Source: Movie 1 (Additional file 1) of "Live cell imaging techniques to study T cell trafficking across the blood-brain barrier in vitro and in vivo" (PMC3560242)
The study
The authors describe imaging methods for following T cells at the blood-brain barrier, using a flow chamber with cultured mouse brain endothelium and a spinal cord window in living mice.

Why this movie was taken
It is the low-magnification example of the flow chamber assay. A layer of wild-type primary mouse brain microvascular endothelial cells, stimulated with TNF-α, is perfused with CD4+ T cells (myelin-peptide-specific mouse Th1 line). Single panel, phase contrast, 10x objective, no fluorescent marker. T cells above the endothelium look bright; any beneath it look dark. Flow runs left to right. Shear is first low (0.1 dyne/cm2 in the caption, 0.2 in the methods), then raised to 1.5 dyne/cm2. The upper clock runs from the start; the lower clock is for the higher-flow phase and reads about -5 min at the start, although the text gives the switch at 4 min. 12 images per min, about 19 min; field about 869 x 653 µm; scale bar 200 µm.

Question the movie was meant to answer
How do T cells behave on the endothelium at low flow and after flow is raised?

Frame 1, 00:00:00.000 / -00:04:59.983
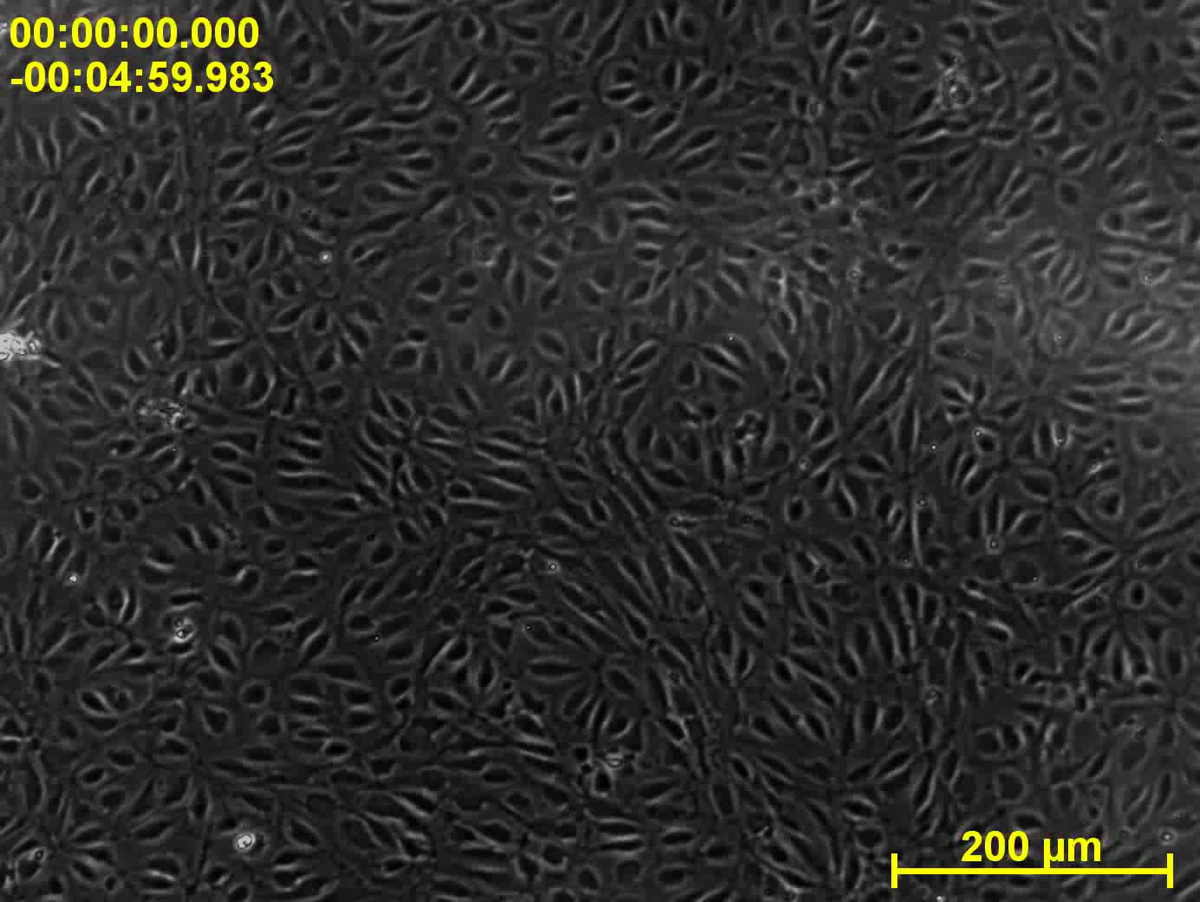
The brain endothelium forms a continuous sheet here and has captured few, if any, T cells yet, so this is the baseline before recruitment. Tightly packed endothelial cells, many spindle-shaped and grouped in swirling patches, cover the field without an obvious gap. Their orientation varies from patch to patch rather than following the flow, as expected of a static culture only just exposed to shear.

In the body, such cells line CNS microvessels, and their tight junctions limit passage into the tissue. From other work, TNF-α makes them display more ICAM-1 and VCAM-1, which activated Th1 cells bind through the integrins LFA-1 and α4β1. A T cell is captured, arrests, polarizes and crawls, often against the flow on brain endothelium, before some cross. Low shear gives T cells time to make contacts; the later increase tests whether those bonds hold and whether the cells can still crawl and cross under load.

The few small bright bodies could be early T cells, but without motion they cannot be told from rounded or dying endothelial cells or debris. The many dark ovals are probably endothelial nuclei and cell bodies, so darkness alone does not yet identify a T cell beneath the layer.

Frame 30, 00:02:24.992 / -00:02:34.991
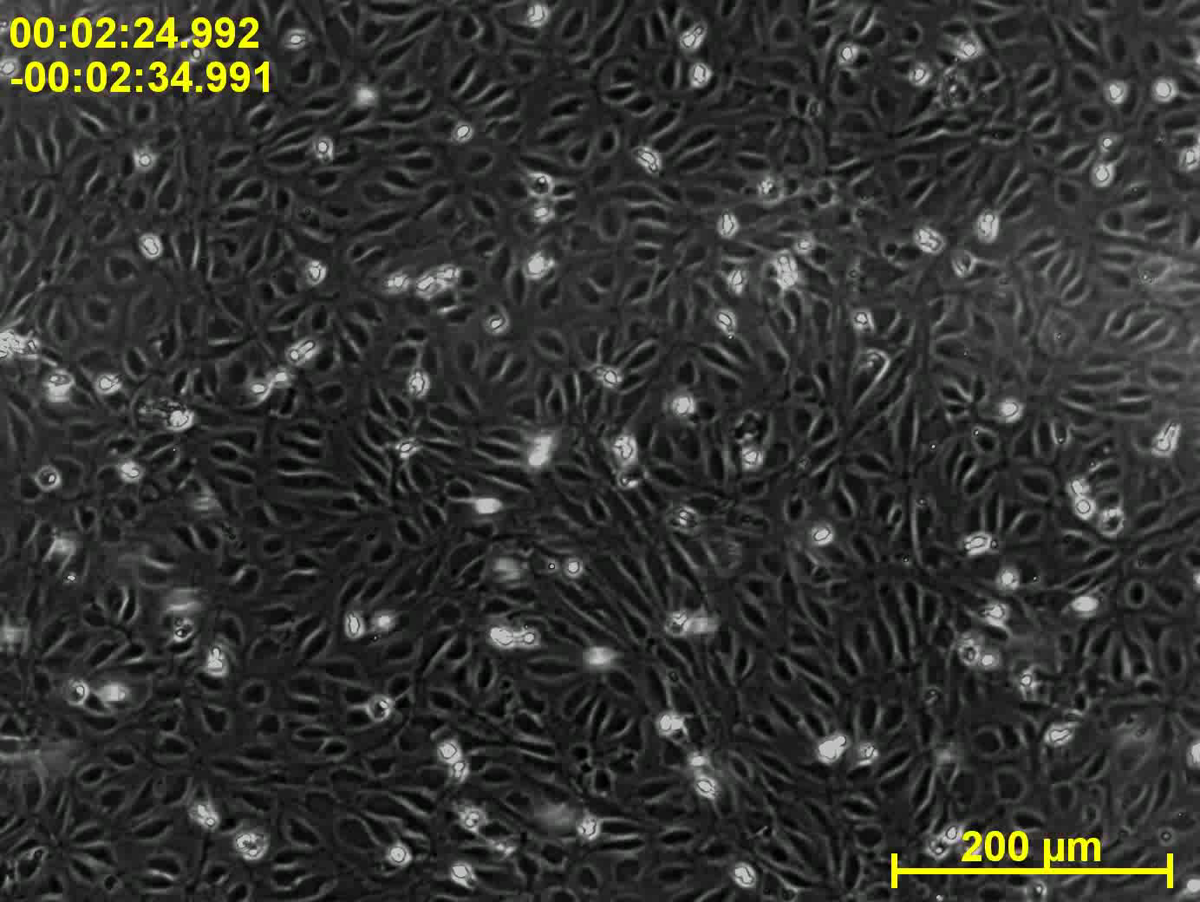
The inflamed endothelium is now capturing T cells from the low-shear stream. The first cells drift in out of focus above the layer at about 25 s, and at 30-35 s they pass as long, faint streaks. From 40 s onward most appear as compact discs or short smears, so the flow probably fell to its low-shear level only then, giving cells time to sink to the wall. By 2 min 25 s dozens of sharp, bright cells rest on the surface, with blurred ones still arriving.

Several T cells hold nearly the same position from about 2 min onward, so they have arrested; others disappear from their spots, so some contacts are brief. Probably VCAM-1 and ICAM-1 hold the arrested cells through α4β1 and LFA-1, although settling under such gentle flow also brings cells into contact. A few T cells stop beside one already bound, perhaps slowed by it. Some look oval or irregular, possibly the start of polarization, but sustained crawling is not yet clear.

All identifiable T cells remain bright, thus above the endothelium. The tiny specks present at the start, some still fixed in place, were probably not T cells.

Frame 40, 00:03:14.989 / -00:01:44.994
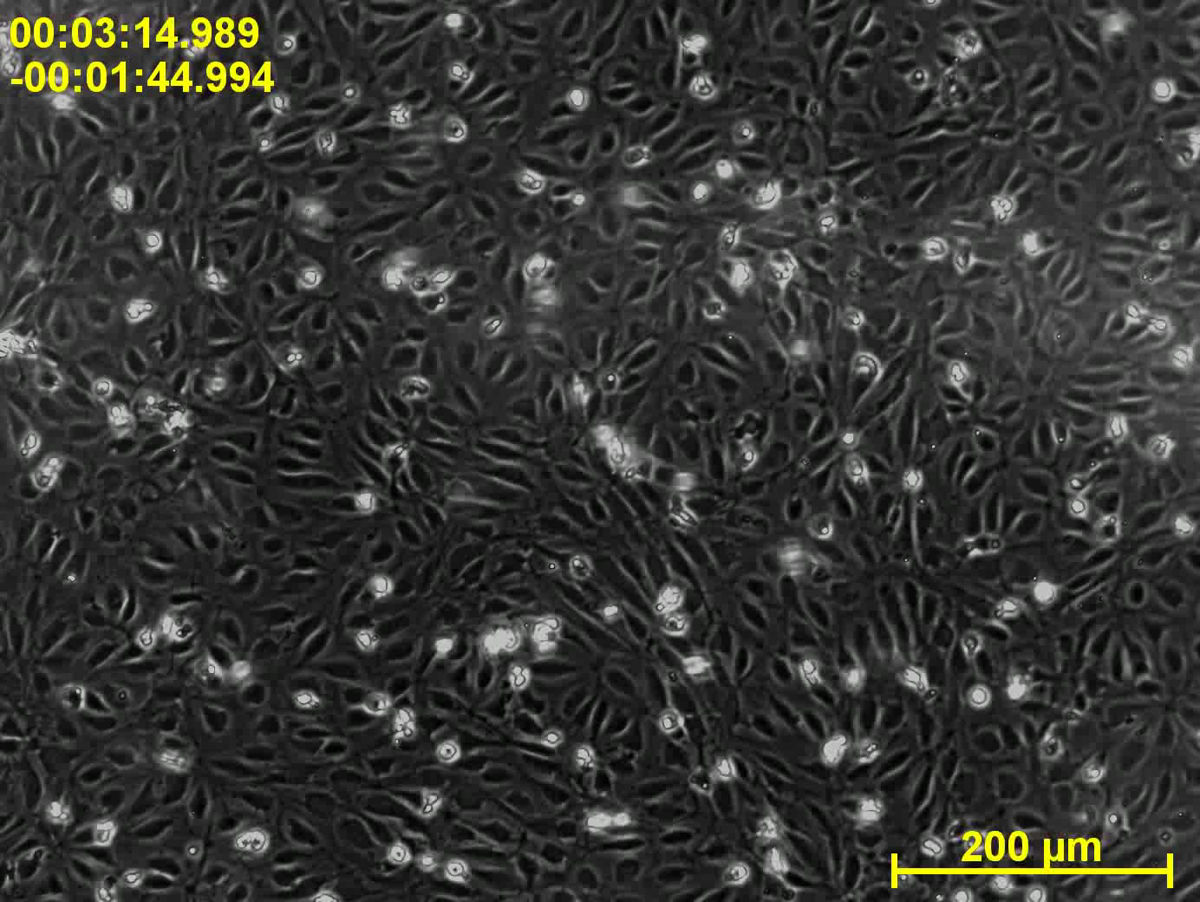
The endothelium keeps accumulating T cells, and some of those already bound appear to be entering the next step, spreading on its surface. New cells still arrive as blurred, out-of-plane bodies, so supply from the low-shear stream continues. Many earlier arrivals hold their places across the 50 s, while others are present only briefly, so capture outpaces release.

A few arrested T cells lose their bright halo and look broader or more irregular without leaving their spots. A rounder cell flattening makes phase contrast weaker; probably integrin binding is driving actin-based spreading, which enlarges the contact and lowers the drag each cell feels. Loss of brightness could also hint at a cell slipping under the layer, but such a partial change is not enough to show crossing.

Small groups grow where T cells were already bound, which supports slowing or capture by neighbours, though shared sticky endothelial patches would do the same. Sustained crawling is still not clear, and resistance to high shear remains untested.

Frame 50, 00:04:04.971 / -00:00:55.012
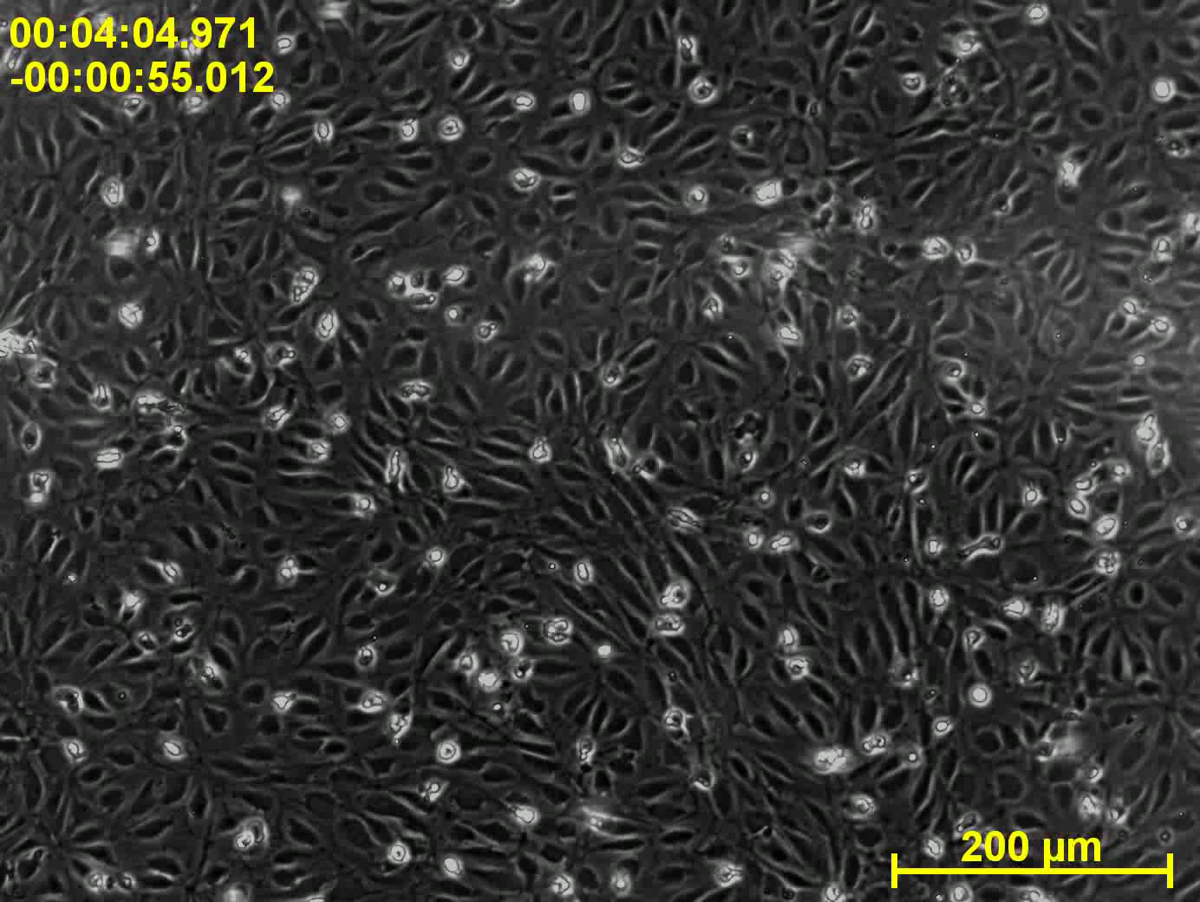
The endothelium still gains T cells, but the population is shifting from arrival toward firm arrest: fewer blurred cells pass above the layer, while more sharp ones rest on it. The supply may be thinning as the low-shear phase ends. Turnover continues, since some newcomers vanish within 5 to 20 s while many others keep their places throughout.

The arrested T cells do not respond alike. One becomes dimmer and broader on the spot over about 30 s, while a close neighbour stays round and bright for the full 50 s. Probably the flattening cell has received chemokine or integrin signals that reorganize its actin, and the round one has not yet. A few bound cells also shift by less than a cell width, some upstream, perhaps the first crawling, although a shape change could look the same.

No sudden wash-off occurs as the upper clock passes 4 min, so there is no visible sign yet of raised shear, in line with the still-negative lower clock. Clear crossing is not seen.

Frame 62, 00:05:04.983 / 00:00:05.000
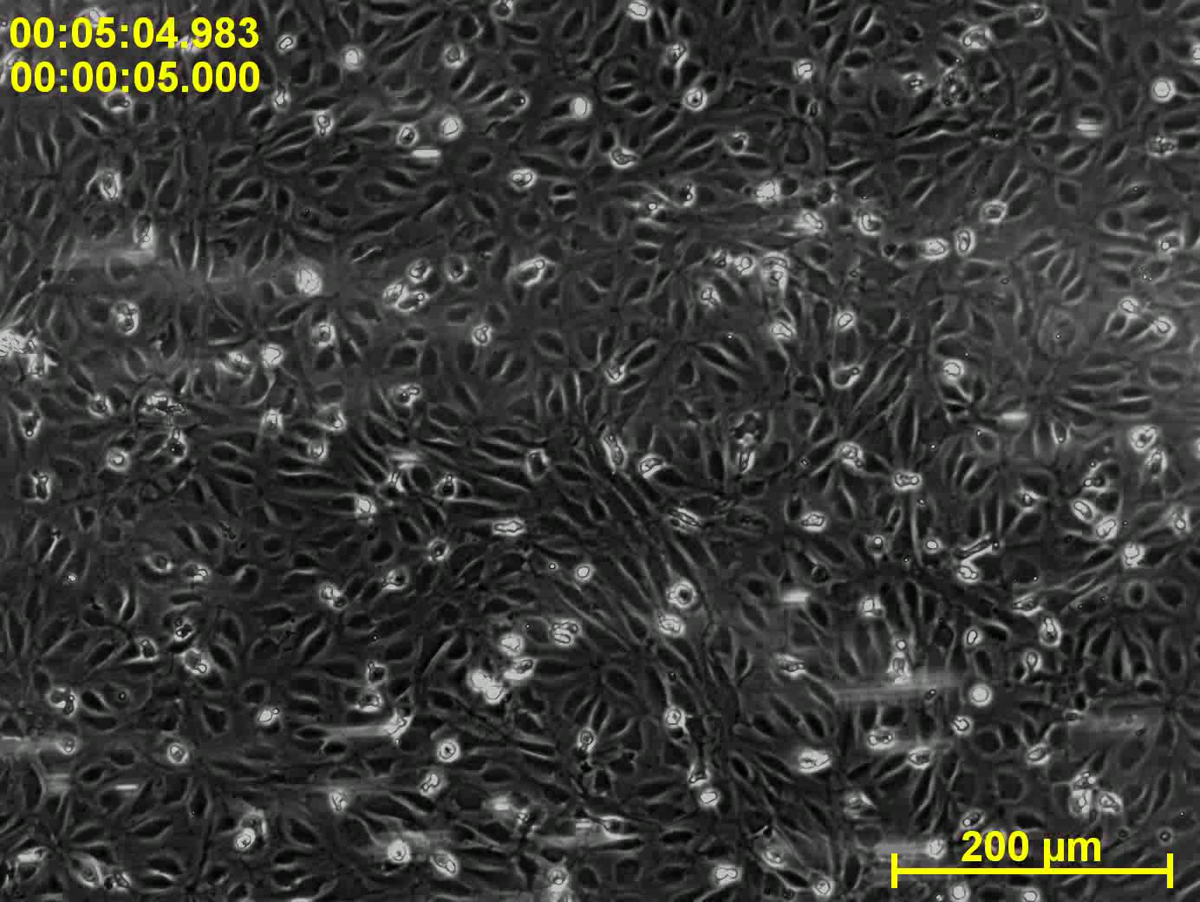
The T cells meet the raised shear in this interval, and most of those already arrested hold on through its first seconds. Until about 4 min 45 s they kept exchanging places slowly, with some arriving and others leaving. Short streaks appear at 4 min 55 s and long ones by 5 min 5 s, as unbound cells are swept along during a single exposure. This puts the switch near 5 min, matching the lower clock rather than the 4 min in the text. The sharper streaks are shorter than the blurred ones, as expected if cells near the endothelium move more slowly than those higher in the stream.

Some bound cells are lost or shifted, but there is no mass wash-off. Several still-round, bright cells stay put beside flattened ones, so visible spreading is not required for this initial resistance. Probably activated LFA-1 and α4β1, anchored to actin, share the load across many bonds. The endothelial sheet remains continuous. Seconds of high shear are too few to judge lasting arrest, crawling or crossing.

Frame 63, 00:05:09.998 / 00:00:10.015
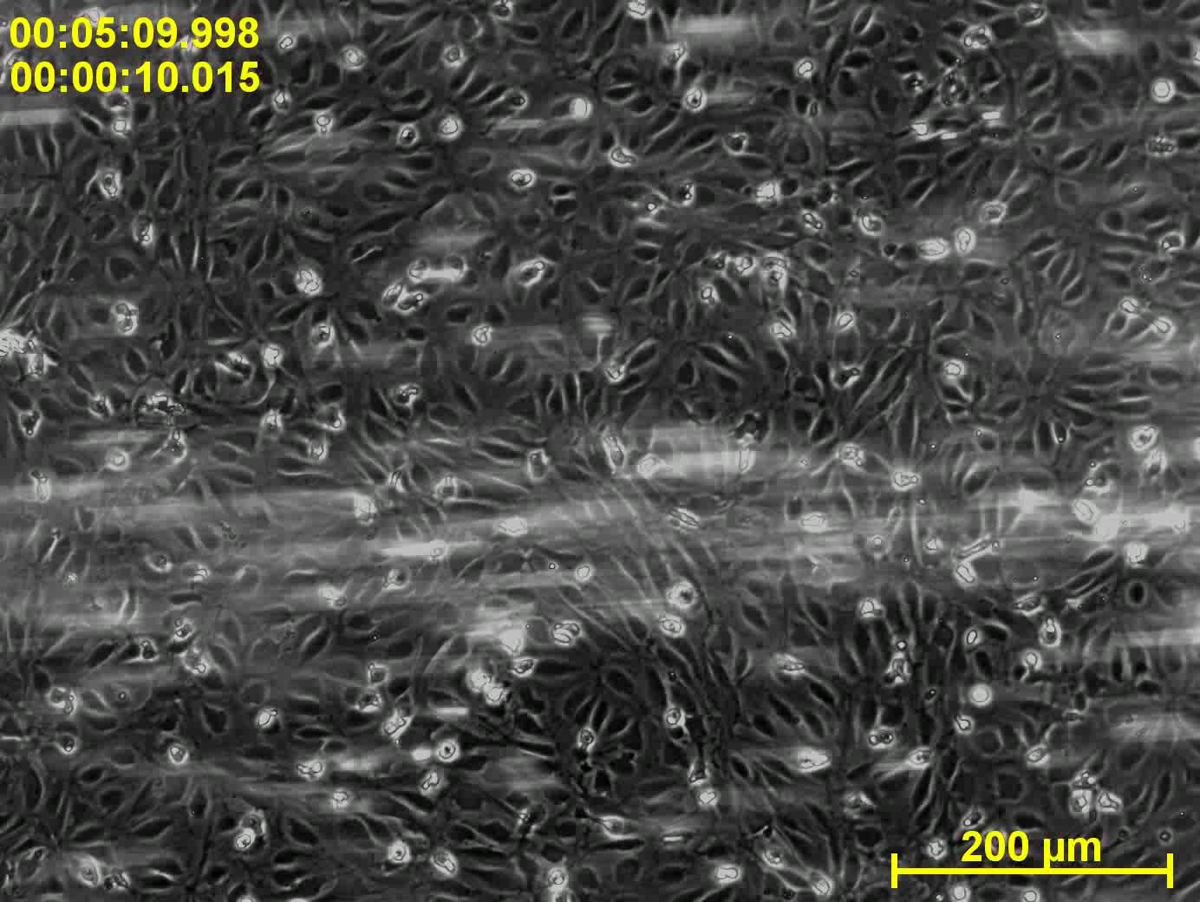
The arrested T cells are now withstanding the raised shear while a dense wave of unbound T cells rushes over them. Nearly all those I can follow keep their places over these 5 s, including the round pair in mid-field, the small clusters and both round and flattened cells. As a rough estimate, this flow pulls on a rounded T cell with about 100 pN, more than one integrin bond usually bears for long, so many LFA-1 and α4β1 bonds probably share the load.

The passing cells form broad, blurred streaks, so most travel well above the endothelium, too far and too fast to bind. They are probably a pulse from the inlet and tubing, perhaps joined by cells torn loose upstream; the few local losses cannot account for so many. The apparent thinning of supply before the switch therefore did not mean that upstream cells had run out.

Streaks veil some bound cells, so brightness changes there do not indicate spreading or crossing. Crawling is not yet visible.

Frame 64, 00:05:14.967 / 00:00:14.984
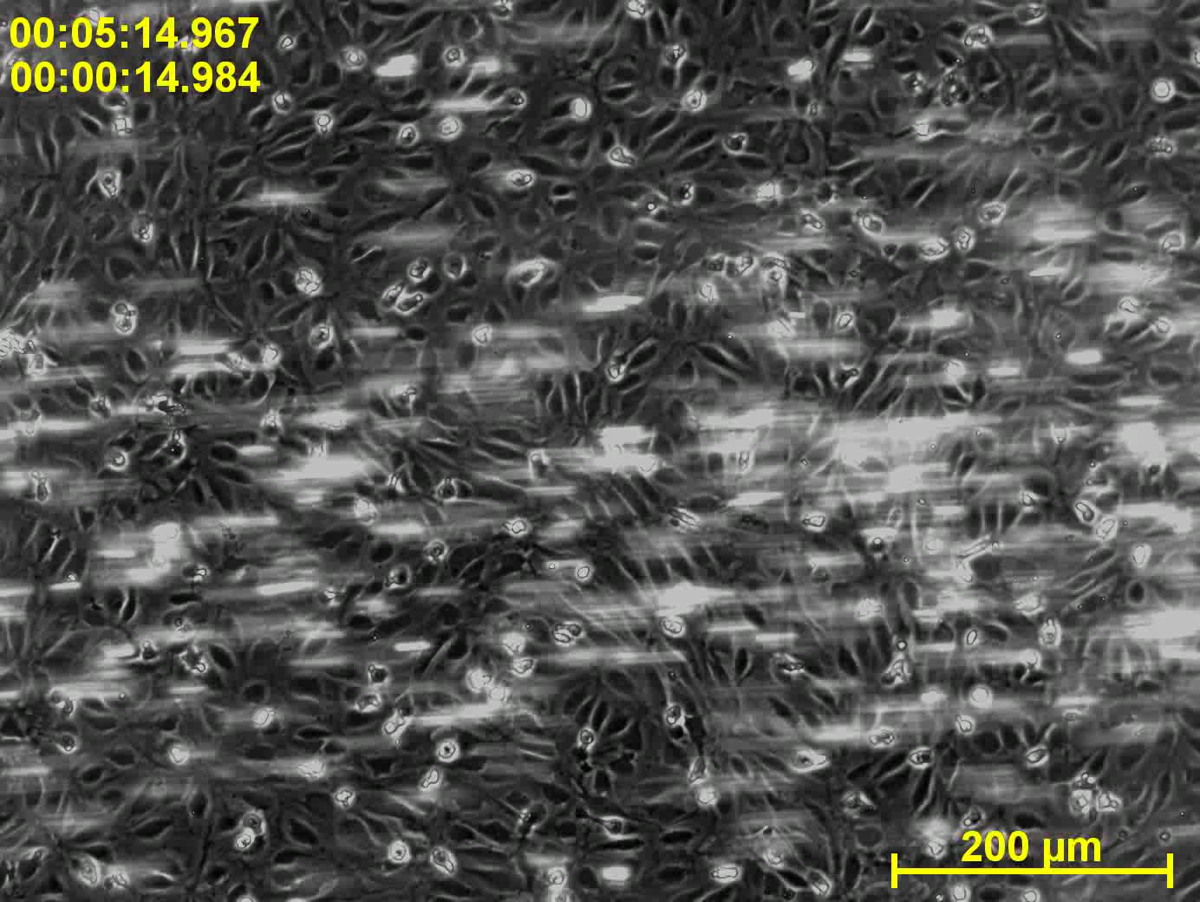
The arrested T cells still hold at 15 s of raised shear, while the passing wave grows denser and reaches streamlines nearer the endothelium. Many streaks are now short and sharp, whereas 5 s earlier most were broad and blurred. Flow is slowest near the wall, so the fast cells from higher in the chamber probably arrived first and these lower, slower ones followed. That supports a pulse from the inlet, although cells torn loose upstream could add to it.

These near-surface cells are the ones that could touch the endothelium, yet I cannot identify one being captured. At this shear each probably passes adhesion molecules too briefly to form lasting bonds, whereas cells bound earlier had minutes to strengthen theirs.

Most unveiled T cells, flattened or round, keep their places, and some reappear in place where streaks have cleared. A bright streak covers one of the round mid-field pair, so its fate is unknown; its partner stays. Crawling and crossing are not visible.

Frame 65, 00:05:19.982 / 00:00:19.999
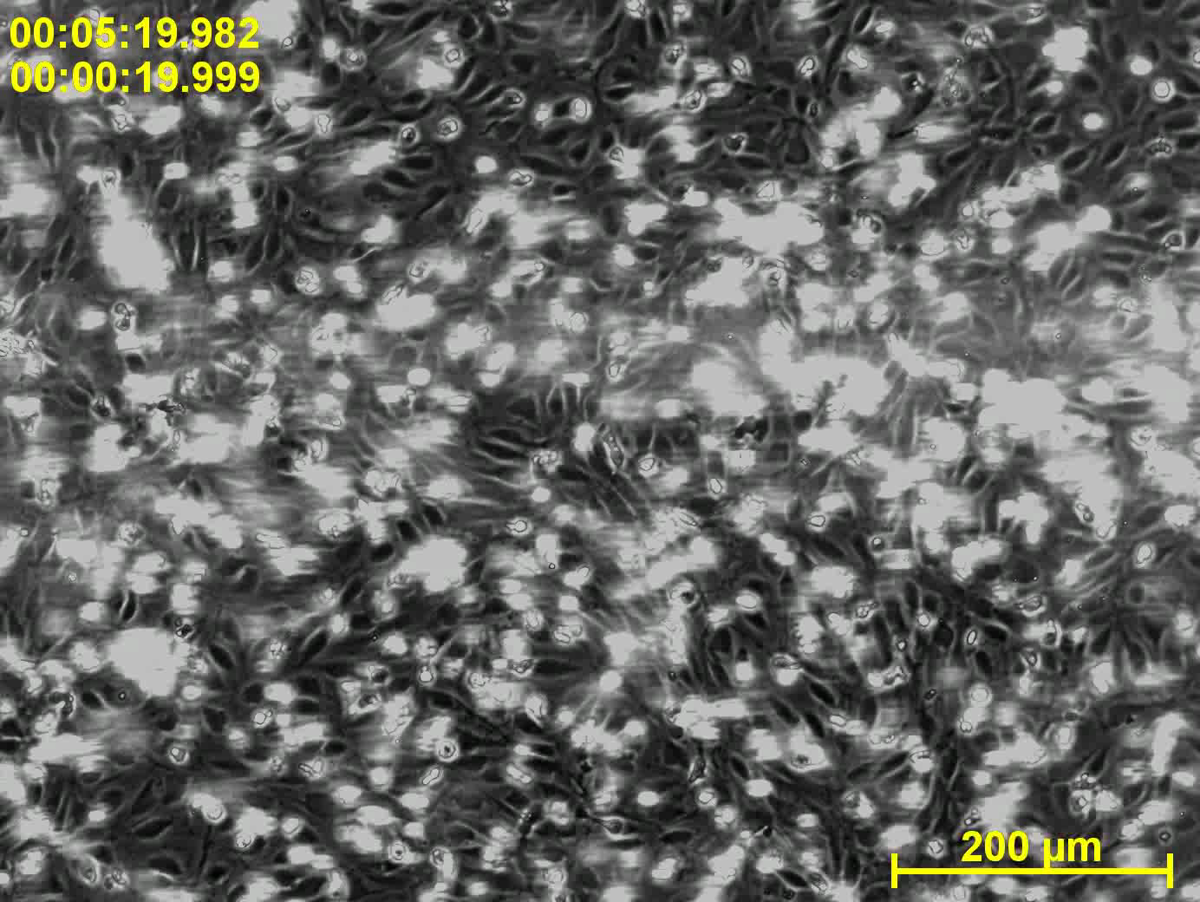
The T cell wave is now at its densest so far, and the flow carrying it has probably slowed sharply for the moment. Five seconds ago the passing T cells drew long streaks; now most appear as compact bodies, with only slight smearing. Cells near the endothelium would look slower anyway, but the blurred ones higher in the stream are short too, so a dip in flow fits better. The lower clock therefore may not mark steady 1.5 dyne/cm2, and my earlier force estimate should not be applied to this moment.

Many passing bodies are lobed and several cells wide. Some may be overlapping cells, but others are probably clumps, since activated T cells can stick to each other through LFA-1 and ICAM-1.

Previously arrested T cells, round and flattened, remain in place wherever visible. Slower flow would give newcomers longer contact with the endothelium, and a few sharp new cells lie near it, but one frame cannot distinguish capture from passage. Crossing is not visible.

